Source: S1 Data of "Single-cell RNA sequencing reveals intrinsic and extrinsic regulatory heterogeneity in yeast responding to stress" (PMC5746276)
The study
The authors use single-cell RNA sequencing and live imaging of fluorescently tagged regulators to ask how genetically identical budding yeast (Saccharomyces cerevisiae) cells differ from one another before and after salt stress.

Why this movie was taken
It is a representative time course of two regulators followed in the same living cells. Strain AGY1331 (BY4741 background) carries Msn2-mCherry (red; a stress-responsive transcription factor) and Sfp1-GFP (green; an activator of ribosomal protein genes). Each colour shows where that protein is in the cell; there is no separate nuclear marker. Single panel, both colours merged, epifluorescence with a 100x objective. Cells are stuck to a concanavalin A-coated coverslip at 30 °C under steady flow of low-fluorescence medium, switched to medium with 0.7 M NaCl at 81 min. The scale bar (10 µm) is white before NaCl and red after it is added. The methods state imaging every 300 s; no clock is printed. 35 frames.

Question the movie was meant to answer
Where are Msn2 and Sfp1 in individual cells before and after salt is added, does this change over time, and how do the two proteins compare within a cell and between cells?

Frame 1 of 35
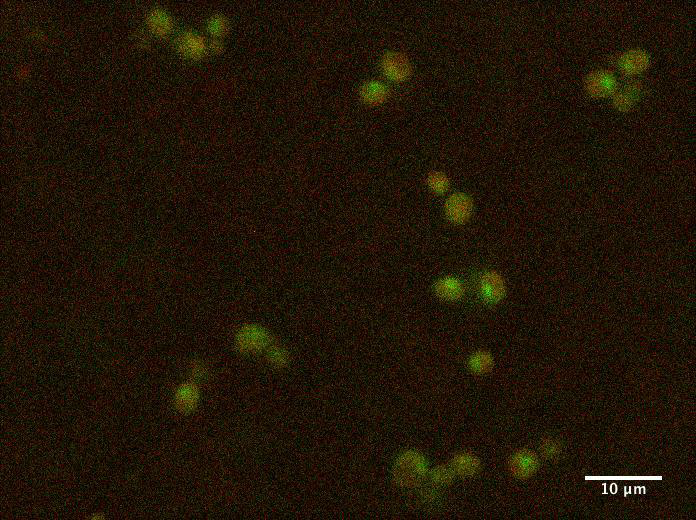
These budding yeast are growing without added salt, and the two regulators already occupy different places. In several cells Sfp1-GFP is concentrated in one compact patch, probably the nucleus, although no nuclear marker confirms this. Msn2-mCherry is spread faintly through the cell body with no clear focus. It looks weaker over the Sfp1 patch in a few cells, including the right-hand cell of the central pair, but is about level there in others, so Msn2 is not concentrated in the probable nucleus; light from above and below the nucleus would hide a modest exclusion.

From other work, TORC1 and PKA signalling in well-fed cells keeps Sfp1 in the nucleus (PMC9658999), where it promotes ribosomal protein and ribosome biogenesis genes. PKA phosphorylation meanwhile keeps Msn2 out. Osmotic stress draws water from the cell, activates the Hog1 pathway and shifts this balance: Msn2 is dephosphorylated, enters the nucleus and induces defence genes, while Sfp1 tends to leave. Both can move within minutes because existing protein is relocated. The salt step will test whether these shifts are coupled within each cell.

Cells already differ. Both members of one neighbouring pair have strong Sfp1 patches, whereas the nearby large cell and its smaller partner show both proteins almost evenly mixed. That could reflect real differences in Sfp1 activity or expression, or a nucleus outside the focal plane; one noisy frame cannot decide. Small cells touching larger ones are probably buds or recent daughters, consistent with growth.

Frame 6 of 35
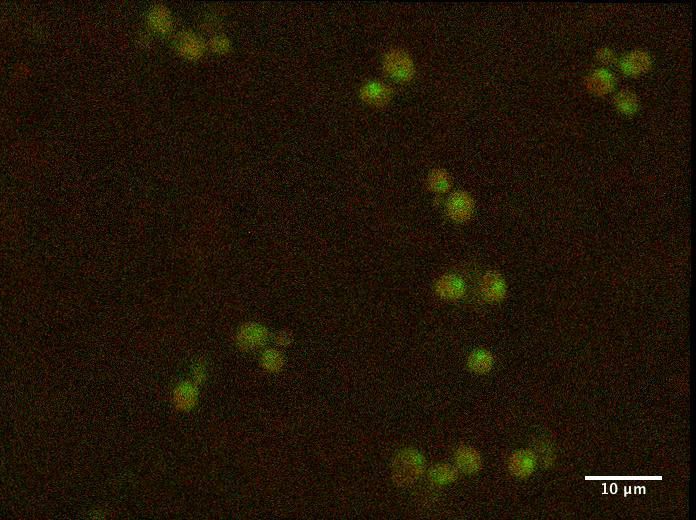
The cells keep growing in salt-free medium, and over about 25 minutes the resting arrangement holds: Sfp1 stays concentrated in one patch per cell in many cells, while Msn2 remains diffuse and forms no lasting focus. This fits sustained TORC1 and PKA activity, inferred here rather than measured.

Small new cells, probably buds, have appeared or enlarged beside the central-left pair and in the upper-right cluster, so ribosome production presumably still has growth to supply.

The large cell and smaller partner that first looked evenly mixed now both show Sfp1 patches, so their earlier state was not a fixed lack of nuclear Sfp1. Fresh import is possible, but nuclear movement through the focal plane could explain it too. The solitary cell supports that caution: its patch shifts from one side to another and briefly blurs, as expected if the nucleus moves or the cell turns. Single-frame differences between cells are therefore weak evidence for differences in regulation.

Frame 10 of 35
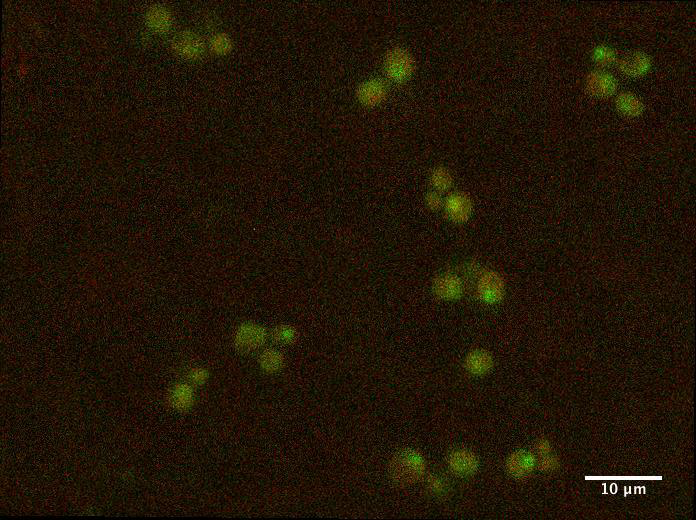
The population is still growing without stress, and two small cells gain a compact Sfp1 patch, probably as each receives a nucleus or brings it into focus. The bud-like cell beside the large central-left cell is dim and patchless up to frame 8. At frame 9 a patch appears on the side facing the large cell, and by frame 10 it lies farther inside, as expected if a nucleus has just passed through the bud neck. The small cell in the upper-right cluster brightens similarly, slightly earlier. Nuclear inheritance during mitosis would explain both, since a bud carries no nucleus until anaphase, though division itself is not resolved here. Meanwhile the bud in the group just above the central pair enlarges steadily, so growth continues.

Sfp1 patches persist in many older cells but fade in others, including the lower member of the upper-central pair and the small upper cell of the group above the central pair. Focus drift and nuclear movement remain possible, and so does real export: in other work nuclear Sfp1 dips at budding and around nuclear division (PMC9658999).

Msn2 stays mostly diffuse. One upper-left cell shows a compact brightening at frame 7 only. Unstressed yeast are known to pulse Msn2 into the nucleus (PMC9678356), so this may be such a pulse, but one noisy frame cannot establish it.

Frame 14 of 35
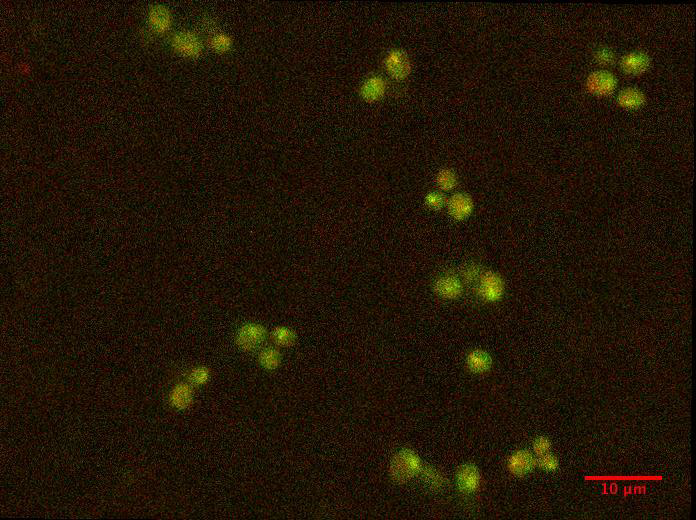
The salt has now reached the cells, and within the first frame after the switch Msn2 begins to gather in a compact region in many of them. Up to the last salt-free frame Msn2 stayed diffuse while Sfp1 patches persisted. Now Msn2 is concentrated on the Sfp1 patch in the solitary cell, the upper member of the upper-central pair, the small left cell of the trio above the central pair and the upper right-hand cell of the upper-right cluster, so Msn2 has probably entered the nucleus there. Other cells lag: in the right-hand cell of the central pair Msn2 has risen broadly and is not yet centred on the Sfp1 patch. Hog1 activation and reduced PKA signalling could drive this import.

Sfp1 has not clearly left: its patches remain where Msn2 arrives, so Msn2 entry does not require Sfp1 to exit first.

The cells shrink by about 14% in outline area (median), and both proteins become roughly a third or more brighter in the cytoplasm, as expected if water loss concentrates them, though a focus change could contribute. The response is uneven: the small upper-right cell dims without a clear Msn2 focus, perhaps because it left the focal plane.

The switch falls after 13 frames, not the 16 that 81 min would need at 300 s per frame. The recording probably begins about 15 min into imaging.

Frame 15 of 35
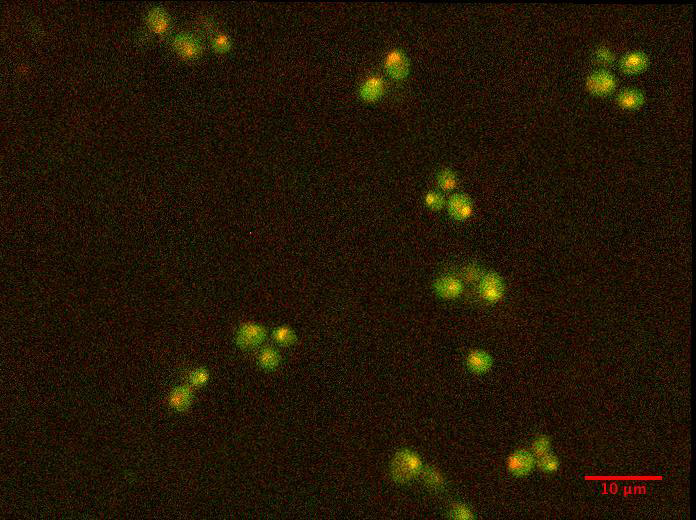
Msn2 now moves decisively into one compact site per cell, probably the nucleus, in nearly all the in-focus cells. Between these two frames, nominally 5 minutes, its enrichment in that site rises from about 1.7 to 2.6 times the cytoplasm (median), and foci sharpen in both upper-central cells and all three upper-left cells. Msn2 in the surrounding cytoplasm stays about level meanwhile, as expected if existing protein is relocated by dephosphorylation and import. The focus lands on the site where Sfp1 was already gathered, which strengthens the case that both mark the nucleus.

Sfp1 differs more between cells. In the right-hand central cell and the large vacuolated cell at lower centre, Msn2 arrives where Sfp1 is still concentrated and both overlap. In the upper member of the upper-central pair and the largest cell of the lower-right trio, Msn2 dominates the focus while Sfp1 fills the rest of the cell, so Sfp1 may be starting to leave; the merged signals cannot prove loss.

The small upper-right cell still lacks a clear focus, through a weaker response or an out-of-plane nucleus.

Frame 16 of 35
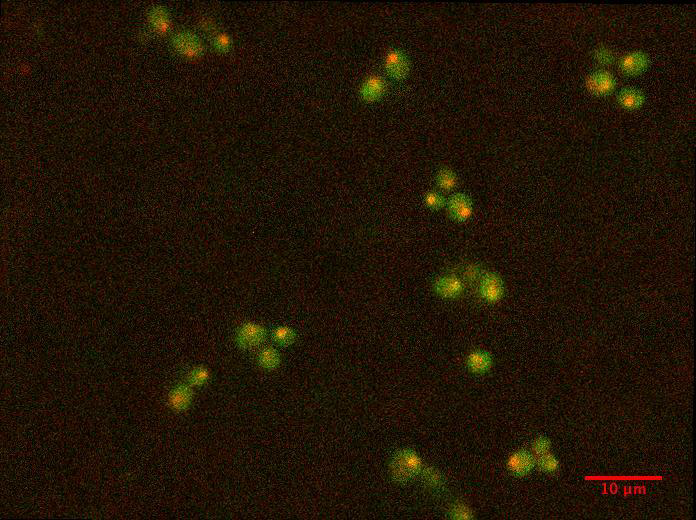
Sfp1 now appears to start leaving the sites where Msn2 has gathered, so the nuclei are probably exchanging a growth regulator for a stress regulator. Sfp1 enrichment at the Msn2 focus falls from about 1.5 to 1.3 times the cytoplasm (median), while Msn2 reaches its highest enrichment, nearly threefold. In the large cell of the trio above the central pair, and in the upper member of the upper-central pair, Sfp1 drops as Msn2 climbs. In that trio's small left cell and the lower member of the upper-central pair, the shift toward Msn2 comes mainly from further Msn2 import, because their Sfp1 enrichment has hardly changed. Because Sfp1 persists around the focus, relocation fits better than destruction or uniform bleaching.

This supports the earlier hint of Sfp1 exit and suggests an order: Msn2 accumulates first, and Sfp1 begins to decline about one frame later, incompletely so far. Falling TORC1 and PKA activity could drive the exit; inhibiting either moves Sfp1 out of the nucleus in other work (PMC9658999).

Timing varies between cells. The right-hand central cell's focus still looks mixed, as does the solitary cell's, while the small upper-right cell still shows no Msn2 focus.

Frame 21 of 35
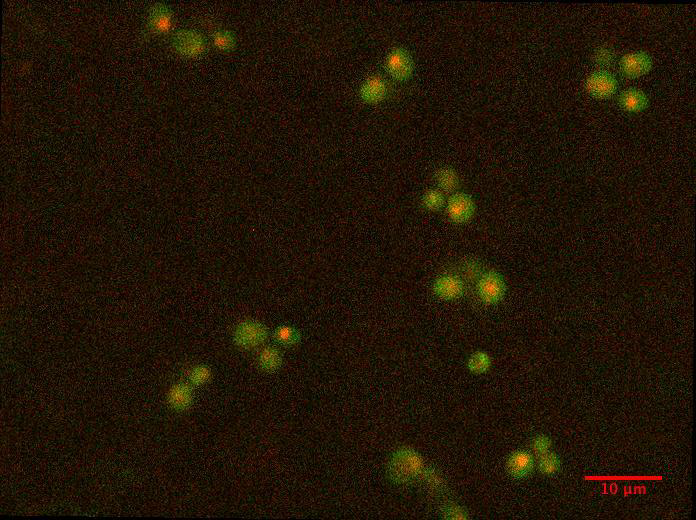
The cells now move from a shared first response into different courses, with Msn2 staying nuclear in some and dispersing in others. Msn2 keeps a strong focus in the right-hand cells of the upper-right cluster, the upper-central pair and the right-hand cell of the central-left trio, where it sharpens over the last two frames. It fades to a diffuse signal in the largest upper-left cell and, by the end, in the small left cell above the central pair and the smaller cell of the lower-left pair. Export as cells adapt could explain this, probably through returning PKA activity, though nuclei leaving focus could mimic it. Most cells have meanwhile regained their pre-salt outline area, so volume recovery runs ahead of Msn2 exit.

Sfp1 keeps draining from the nucleus slowly. Its enrichment at the Msn2 focus falls to about 1.2 times the cytoplasm by frames 20–21, and the right-hand central cell's focus stays mixed until about frame 18 before Msn2 dominates it. Sfp1 shows no general return to foci.

The solitary cell behaves differently. It keeps its Msn2 focus until frame 19; at frame 20 it shrinks, loses the focus and about 40% of its total Msn2 signal, and becomes patchy and brighter in the Sfp1 channel, which then starts to fade. This abrupt collapse suggests injury or death, possibly with autofluorescence, rather than Sfp1 re-entry.

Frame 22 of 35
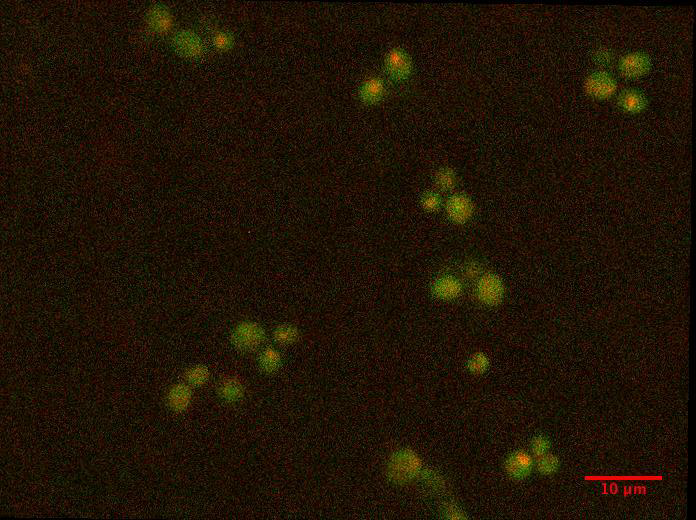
Msn2 is now leaving the nucleus in some cells while staying in or re-entering it in others, so the population is no longer moving in step. In one nominal 5-minute interval, strong foci give way to nearly diffuse Msn2 in the right-hand central cell and the large cell above it, and the focus weakens sharply in the right-hand cell of the central-left trio. Yet that cell's lower neighbour sharpens its focus, and the upper-central pair and the largest cell of the lower-right trio keep theirs, so a field-wide focus shift is not enough; individual nuclei could still leave the focal plane. Fluctuating PKA activity could drive such asynchronous shuttling.

The small left cell above the central pair regains a focus, so its earlier fading was not lasting adaptation. Sfp1 shows no general return.

The solitary cell stays small while its Sfp1 signal falls again, consistent with injury. A cell newly beside the lower-left pair probably arrived with the flow, since it is too large to have grown there in one interval; its Sfp1-rich centre therefore says little about recovery.

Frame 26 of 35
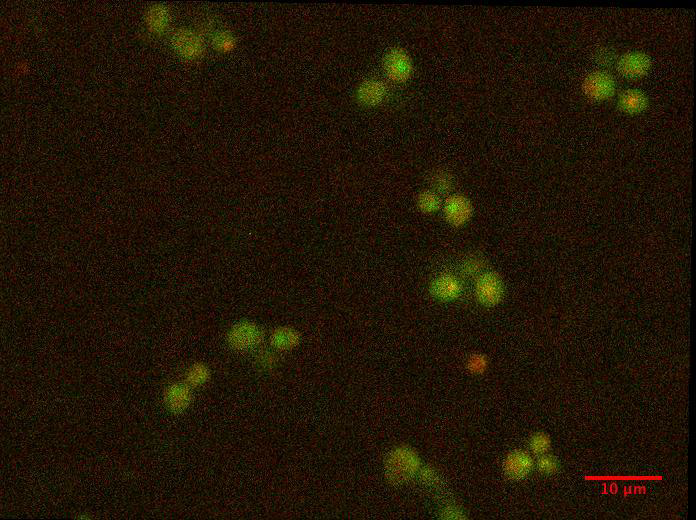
The cells are now adapting to the salt: Msn2 leaves most nuclei, reaching its unstressed spread by about frames 24–25, and in some cells Sfp1 returns. Msn2 foci disperse in the upper-central pair and the largest cell of the lower-right trio within about two frames. Sfp1 then regathers more slowly: patches form in the large cell above the central pair and the upper right-hand cell of the upper-right cluster by frame 24 and persist, while patches in the upper member of the upper-central pair and right-hand cell of the central-left trio are clear only at the end. Thus Msn2 exit precedes Sfp1 return in these cells by about one to three frames, probably as PKA and TORC1 activity recover and ribosome production can resume.

Recovery is uneven. The lowest upper-right cell keeps its Msn2 focus throughout, and the left central cell has a mixed focus. The lower central-left cell loses its Msn2 focus but then blurs, so its later state is unreadable.

The solitary cell keeps losing Sfp1 signal while its mCherry-channel signal climbs as a diffuse glow, which fits death with leakage or autofluorescence better than regulation. The newcomer beside the lower-left pair vanishes within one frame, supporting a loose, drifting cell.

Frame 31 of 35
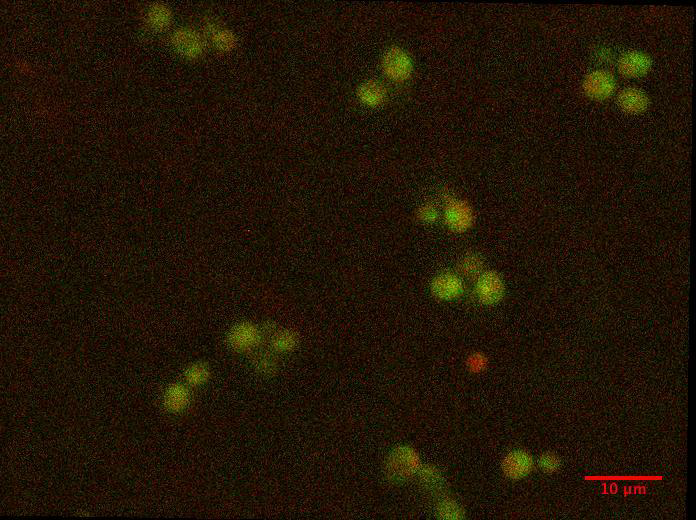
The cells have largely settled into an adapted state in salt, in which Msn2 is mostly cytoplasmic but still enters the nucleus in brief pulses. The lowest upper-right cell, the last there with a strong Msn2 focus, loses it over about two to three frames, and at frame 28 almost no cell has a clear focus. Several then pulse close together. In the upper-left cluster, the far-left and right-hand cells both gain strong foci at frames 29–30 and lose them by 31, while the large cell between them does not. The lower member of the upper-central pair flashes at frame 30, when the left central cell also brightens moderately. Fluctuating PKA activity could drive these pulses, and their overlap may hint at a shared trigger, possibly the imaging light, since blue light can drive Msn2 shuttling (PMC5376668). Nuclei crossing the focal plane could mimic a single-frame flash.

Sfp1 recovery stays uneven. In the left central cell the mixed focus becomes Sfp1-dominated, and Sfp1 patches are clear in the large cell above and its small left neighbour. The patch weakens in the upper member of the upper-central pair by frame 30, and in the right-hand central-left cell it comes and goes.

The lower-right trio abruptly loses its upper small cell at frame 28, probably detached by flow. The solitary cell remains unresponsive, consistent with death.

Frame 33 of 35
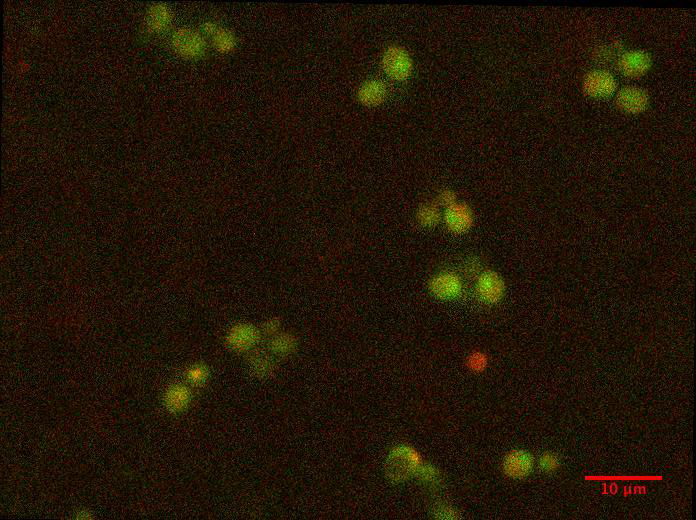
The cells remain broadly adapted to salt, but individual nuclei still take up Msn2 out of step with their neighbours. The lower member of the upper-central pair gains a bright Msn2 focus at frame 32 and has lost it by 33. Because the same cell flashed at frame 30, repeated pulsing is now more likely than noise, though a nucleus crossing the focal plane still fits. The smaller cell of the lower-left pair forms a focus only at 33, while its partner stays diffuse. In the large vacuolated cell at lower centre, a focus appears at frame 33 at the edge facing its neighbour. Its dim interior is probably a vacuole pushing the nucleus aside. Local fluctuations in PKA activity could produce such timing under constant salt.

Sfp1 varies separately: its patch sharpens in the right-hand central cell but fades in the small left cell of the trio above, without an Msn2 focus replacing it. Sfp1 loss therefore need not accompany an Msn2 pulse.

Small cells become clearer in several clusters, possibly buds as growth resumes, though a focus change could also reveal them.

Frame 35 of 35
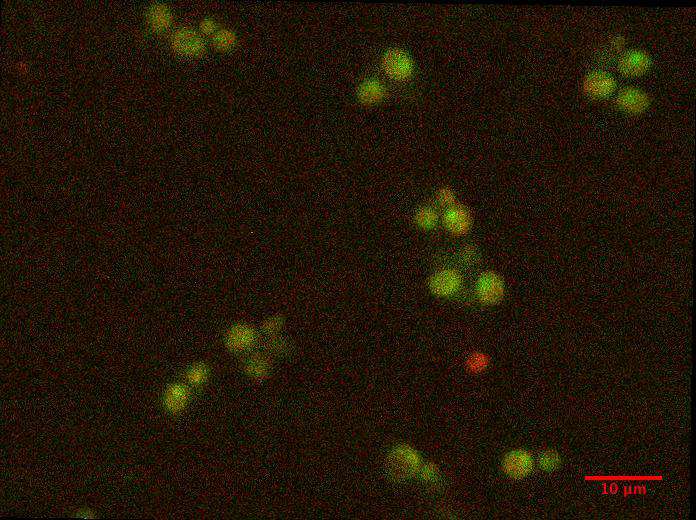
The cells end the movie adapted to salt, with Msn2 mostly cytoplasmic, and the last strong nuclear pulse now finishes. In the vacuolated lower-centre cell, the Msn2 focus brightens further at frame 34 and is gone by 35, so a two-frame rise is followed by loss within one nominal 5-minute interval. Rapid export fits this, perhaps as PKA activity rebounds, although the vacuole edge also softens, so the nucleus may have left focus. The smaller cell of the lower-left pair loses its focus by 34 and at most brightens weakly at 35, while its partner stays diffuse for Msn2, so contact does not synchronise the pair.

Sfp1 regathers in the small left cell of the trio above the central pair at frame 34 but blurs again at 35, so this patch fluctuates or moves through focus. The large cell of that trio and the upper right-hand cell of the upper-right cluster end with clear patches, the right-hand central cell keeps a weaker one, and the left central cell's becomes less distinct. Sfp1 recovery therefore remains uneven even with Msn2 out of most nuclei, suggesting partly separate control. The solitary cell stays small, dim for Sfp1 and bright in the mCherry channel, consistent with death.

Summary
These yeast switch between growth and defence by moving two regulators in and out of what is probably the nucleus. Times count from frame 1 at 5 min per frame. Salt appears at frame 14 (65 min); the companion movie of the same paper switches three frames later and is three frames longer, so this recording probably starts about 15 min into imaging and the stated 81 min still holds. Before salt, Sfp1 sits in compact patches in many cells while Msn2 is mostly diffuse, and new small cells appear. At frame 14 the cells shrink by about 14% in outline area and Msn2 begins to gather; by frame 15 it is focused in nearly all in-focus cells, and its enrichment peaks near threefold at frame 16. Sfp1 declines more slowly in the same site, from about 1.6 times the cytoplasm at frame 14 to 1.3 at 16 and 1.2 by 20–21, but stays in the cell body, which suggests export. Cell size is back by about frames 17–19. Courses diverge by frames 21–22, Msn2 returns to its unstressed spread by frames 24–25, and Sfp1 patches return in some cells from about frame 24. Brief Msn2 foci recur until frame 34. Known PKA, TORC1 and Hog1 signalling could drive this; none was measured here.

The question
The movie answers this partly. The population shift in Msn2 is clear: diffuse in frames 1–13, focused in most cells in frames 15–21, mostly dispersed by frames 25–35. Sfp1 starts in patches, drains gradually from frames 15–21, and returns incompletely (frames 24–35), with fewer clear patches than before salt. Within a cell the two are broadly opposite but not strictly exclusive: Msn2 arrives on top of the Sfp1 patch, mixed foci last until about frame 18 in the right-hand central cell, and Sfp1 can fade without Msn2 arriving (frame 33). The two signals are not simple bleed-through, because in the dying solitary cell each rises while the other falls. Cells differ in timing, duration and later pulses. Without a nuclear marker or several focal planes, nuclear amounts and some single-cell differences remain uncertain.

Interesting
1. Msn2 leads in both directions: it enters within about two frames while Sfp1 takes about six to drain, and it leaves one to three frames before Sfp1 regathers in the cells that recover patches. Sfp1 may respond to a slower signal, such as TORC1. I am fairly sure of the entry order, moderately sure of the exit order. Faster imaging with a nuclear marker and a PKA activity reporter, with and without rapamycin, would test this.

2. Late in constant salt, some pulses are private to one cell (the lower upper-central cell at frame 32, one member of the lower-left pair at 33), but several overlap at frames 29–30, including two cells of the upper-left cluster. Cell-intrinsic fluctuation fits the first kind; a shared disturbance could add the second, and blue imaging light can itself drive Msn2 shuttling (PMC5376668). In related work, unstressed cells of one colony did not pulse Msn2 together more than chance (PMC9678356). I am fairly unsure. Z-stacks, lower light doses and lineage tracking would help.

3. The solitary cell focuses Msn2, then at frame 20 shrinks abruptly, loses its focus and part of its mCherry signal, and flares in GFP. Over the next fifteen frames GFP falls about fivefold while the mCherry-channel signal climbs more than twofold, evenly through the cell. Death is likely; rising autofluorescence fits the climb best, with leakage, degradation or acidification dimming GFP. Propidium iodide, a pH sensor and untagged cells would separate these.

